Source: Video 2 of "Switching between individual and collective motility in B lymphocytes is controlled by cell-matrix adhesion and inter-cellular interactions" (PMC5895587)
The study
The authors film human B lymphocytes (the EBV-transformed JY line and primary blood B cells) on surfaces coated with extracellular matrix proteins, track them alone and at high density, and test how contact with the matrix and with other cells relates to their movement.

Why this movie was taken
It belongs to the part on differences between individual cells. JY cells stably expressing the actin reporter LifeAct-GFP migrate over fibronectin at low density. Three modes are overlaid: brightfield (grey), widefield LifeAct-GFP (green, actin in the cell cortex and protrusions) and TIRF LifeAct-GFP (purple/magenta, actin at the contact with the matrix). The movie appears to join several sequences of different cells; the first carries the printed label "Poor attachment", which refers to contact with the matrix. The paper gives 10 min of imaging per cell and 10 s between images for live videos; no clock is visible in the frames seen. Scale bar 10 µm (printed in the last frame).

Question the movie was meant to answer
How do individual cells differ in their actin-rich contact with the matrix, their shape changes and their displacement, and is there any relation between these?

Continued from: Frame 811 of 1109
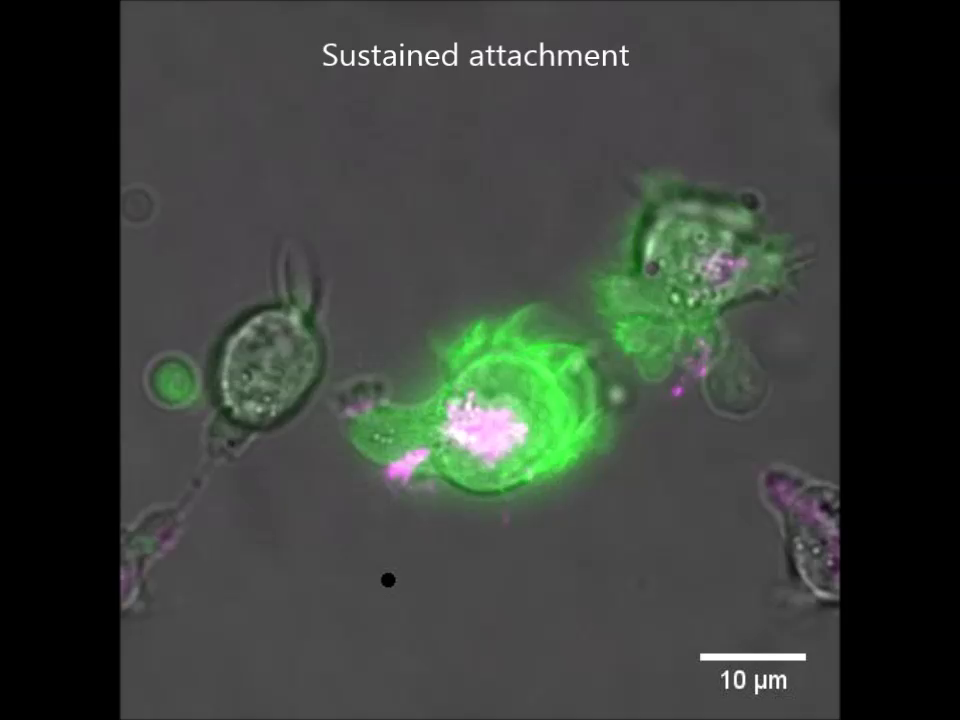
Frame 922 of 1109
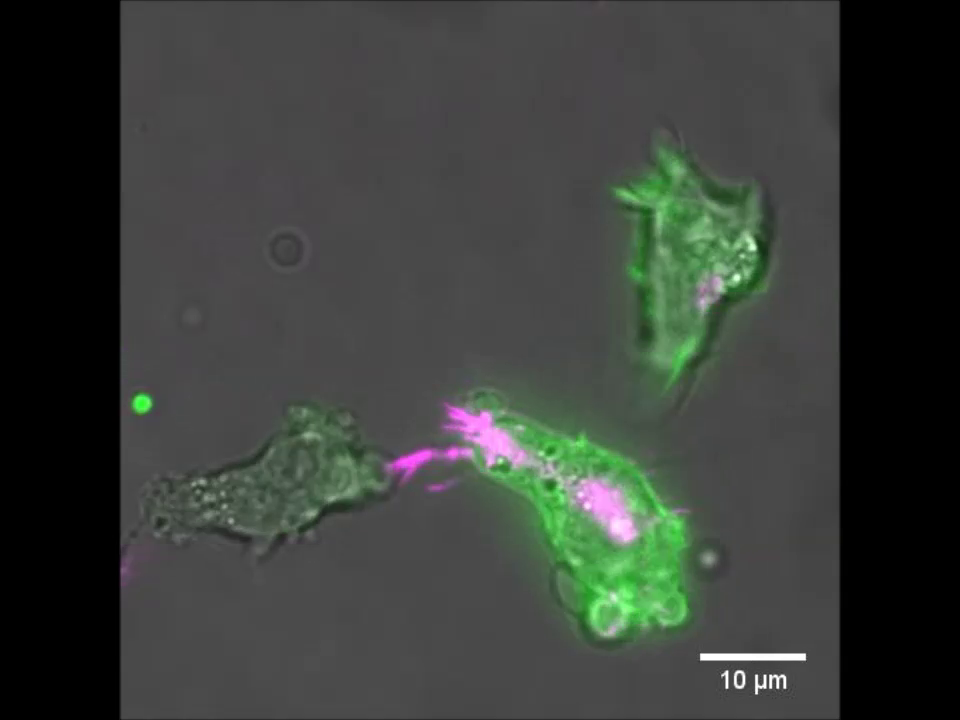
The central cell now earns the label: its main contact persists while the body crawls past it. The TIRF LifeAct patch first seen under the body stays nearly fixed on the fibronectin and ends beneath the tail, as the body advances roughly 15 µm and becomes elongated. A forward contact appears, vanishes as the front lifts into a raised ruffle, then re-forms strongly and remains, though it later shifts back as the front turns. The spiky rear patch and streaks beyond the tail suggest retraction fibres that integrins have not released. Actin growth and contraction thus probably stretch the cell between two grips, so the anchor slows detachment without preventing advance. Late, rounded blebs or ruffles form at the front.

The upper ruffled cell rapidly gains and loses small contacts but gains little net distance, so turnover alone does not ensure travel. The dim oval cell, without clear TIRF signal, rounds, repolarises and extends to the central cell's streak, perhaps touching it.

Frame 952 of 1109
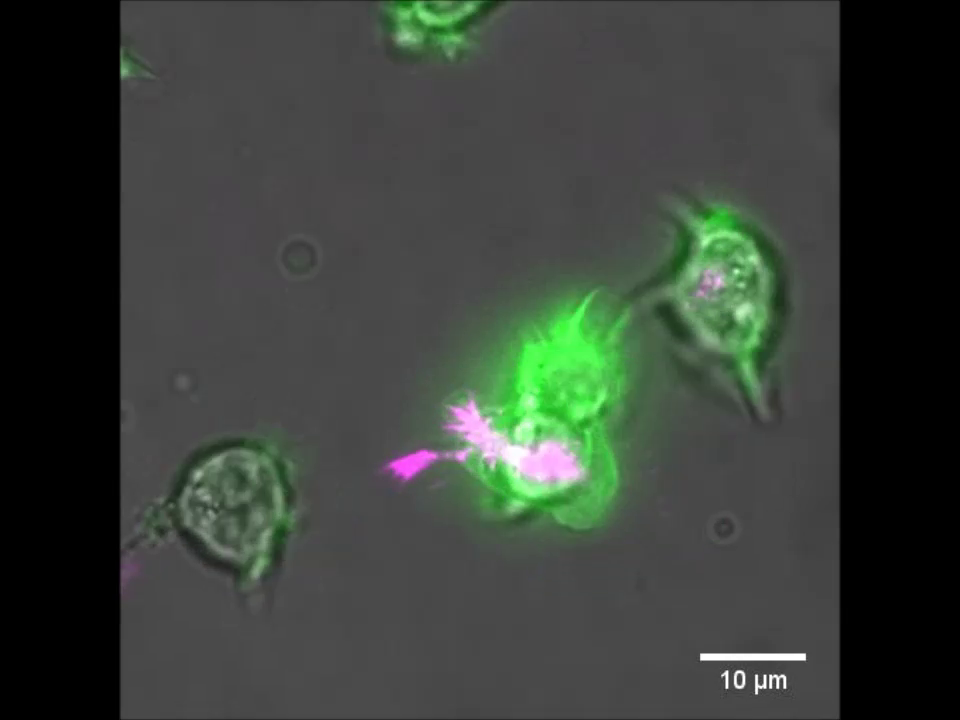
The central cell gives up its front and repolarises around its rear anchor. Its blebs give way to a smooth lamella, then that end pulls back about 10 µm, while a spiky, actin-rich ruffle rises from the neck and grows into a large protrusion without TIRF signal. The forward TIRF LifeAct contact moves back until it joins the rear patch, but that patch and the outlying streak stay fixed. Cortical contraction probably draws the body toward the stronger grip as actin assembly shifts to the new side. The anchor that allowed an advance earlier now limits its net travel.

The upper cell pushes its body past a narrow waist beside a small, nearly fixed contact, reaches close to the central cell, then abruptly rounds back and regrows spikes. Even this small contact may act as a pivot.

The oval cell withdraws from the streak and rounds up, its tail still near the edge. The streak does not follow, so any contact there was probably weak.

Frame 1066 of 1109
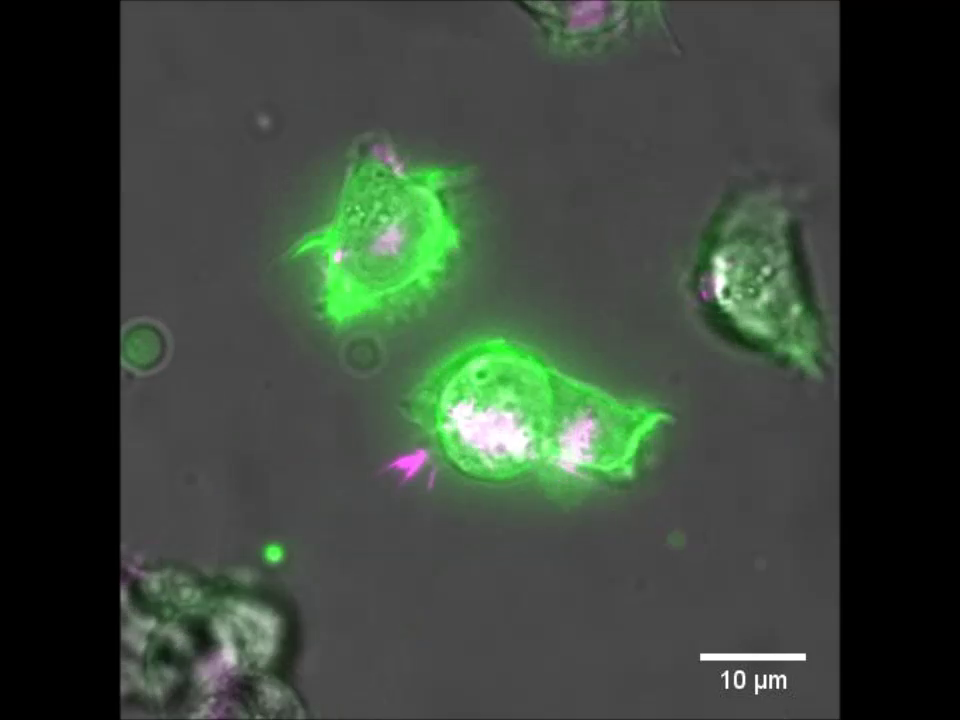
The central cell stays put because it rebuilds its front around a grip it does not release here. The tall ruffle shrinks to a tapered tip and the body becomes compact, probably by cortical contraction. Fine TIRF-positive strands then stand out on the former front side, probably retraction fibres. Late on, a broad lamella spreads over that side with its own TIRF patch. The spiky rear contact holds its place to within about 1 µm, as does the outlying streak; the body settles back over the contact.

The upper cell gains a second contact in a protrusion, then drops it and pulls back to its small, nearly fixed contact, strengthening the pivot reading.

By contrast, a newly entering cell travels about 20 µm behind actin-rich ruffles. Its large TIRF patch appears, then shrinks, leaving a contact in its tail: close contact permits travel when it is remodelled.

The oval cell repeatedly reaches toward the streak from a tail held near the edge, once with a brief, small TIRF patch in its protrusion. Another entering cell, with a TIRF patch beneath it, then reaches it with a thin spike. The oval cell rounds and leaves that spot with it for an out-of-focus cluster, perhaps detached by the encounter.

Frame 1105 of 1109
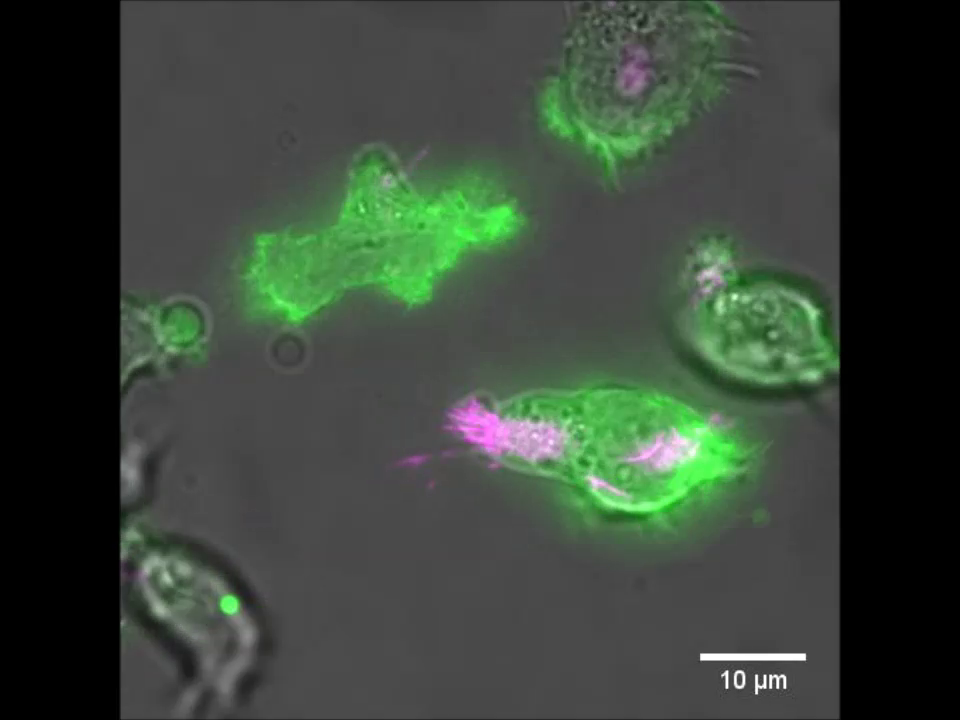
The central cell breaks its stalemate by moving its body between two grips. A brief, raised protrusion on its flank forms and withdraws, then the bulk of the cell shifts into the new lamella, leaving a narrow, vesicle-filled tail over the rear TIRF LifeAct patch. New TIRF-positive streaks and a forward patch build under the front, which advances roughly 7 µm. As the cell's rear edge pulls in, a fan of strands is exposed there, probably retraction fibres still holding integrins under contractile load. The outlying streak, fixed since this group began, shrinks to a small fraction of its area, most of it within about 40 s, while the main rear patch remains: release has begun but is partial.

The ruffled cell that had just travelled in loses its TIRF patch under the body, yet spreads two opposed lamellae about 26 µm tip to tip, its tail nearly fixed. Competing fronts, not only tethering, probably limit its travel. The pivoting cell to its right swings around its small fixed contact.

By contrast, a cell now entering at the top carries its patch along beneath it for about 7 µm, probably by continual renewal. Movement thus tracks coordinated polarity and contact turnover better than contact area.

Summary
JY B cells move by joining actin-driven protrusion, cortical contraction and adjustable grip on fibronectin. TIRF LifeAct shows actin close to the matrix; integrin grip and myosin pulling are inferred. After a title card giving 10 min recordings, the film joins three groups of 300 frames; the image changes every 5 frames, so one frame is about 2 s.

In "Poor attachment" (211 to 510), polarised cells without detectable TIRF actin crawl and turn, while a pear-shaped cell protrudes repeatedly around a nearly fixed contact. In "Dynamic attachment" (511 to 810), the lower clustered cell advances in bouts, making contacts ahead and losing them behind (553, 631, 793) with a pause at 733, and a dim spread cell passes on small, shifting contacts (733). The cell with the largest footprint reshapes but stays. In "Sustained attachment" (811–1109), the central cell stretches from its rear grip (922), pulls back and repolarises (952), then spreads a new front (1066) and shifts its body into it (1105), while the rear contact keeps its place.

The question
Partly. Cells differ from no detectable TIRF actin, through small spots, to broad footprints, and these differences do not rank displacement simply. TIRF-negative cells travel (277–508), although a rounded, ruffling one does not. Large footprints can stay put (511–805), whereas remodelled contacts accompany travel (553, 631, 733, 793, 1066, 1105). Shape change is vigorous in both travelling and tethered cells, so it predicts displacement poorly. Persistent contact often limits net travel (952, 1066), but the body can still advance from it (922). Polarity with contact turnover fits best, by eye. Few cells, neighbour contacts, unequal reporter brightness, saturated TIRF in the largest footprints and no tracks prevent a statistical or causal answer.

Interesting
First, the central cell of the last group has an actin-containing streak beyond its tail that stays fixed for about 9 min, then shrinks almost away (1105). It is probably a retraction fibre. In other migrating cells such fibres can break off and release vesicles (PMC5674152); I am fairly sure of the fibre, not of any deposit here. Membrane and integrin labels, with integrin blocking, would test this.

Second, polarised cells crawl without detectable TIRF actin (277–508). They may use weak, transient or actin-poor adhesion, or friction; T cells in 3D matrix move with low-affinity interactions and no discrete focal contacts (PMC2276041). Movement is clear, but mechanism is not, because their reporter is dim. Interference reflection microscopy, a membrane TIRF marker and non-adhesive coatings would separate these.

Third, the "Dynamic" partner cells settle and lift while overlapping others, one abruptly spreads over a large contact (733), and the oval cell leaves its place after another cell reaches it (1066). Neighbours may pull cells off the matrix or press them onto it. My confidence is low, since ownership of overlapping contacts is uncertain. Differently coloured cells, 3D imaging and traction measurements, with cell–cell adhesion blocked, would test this.

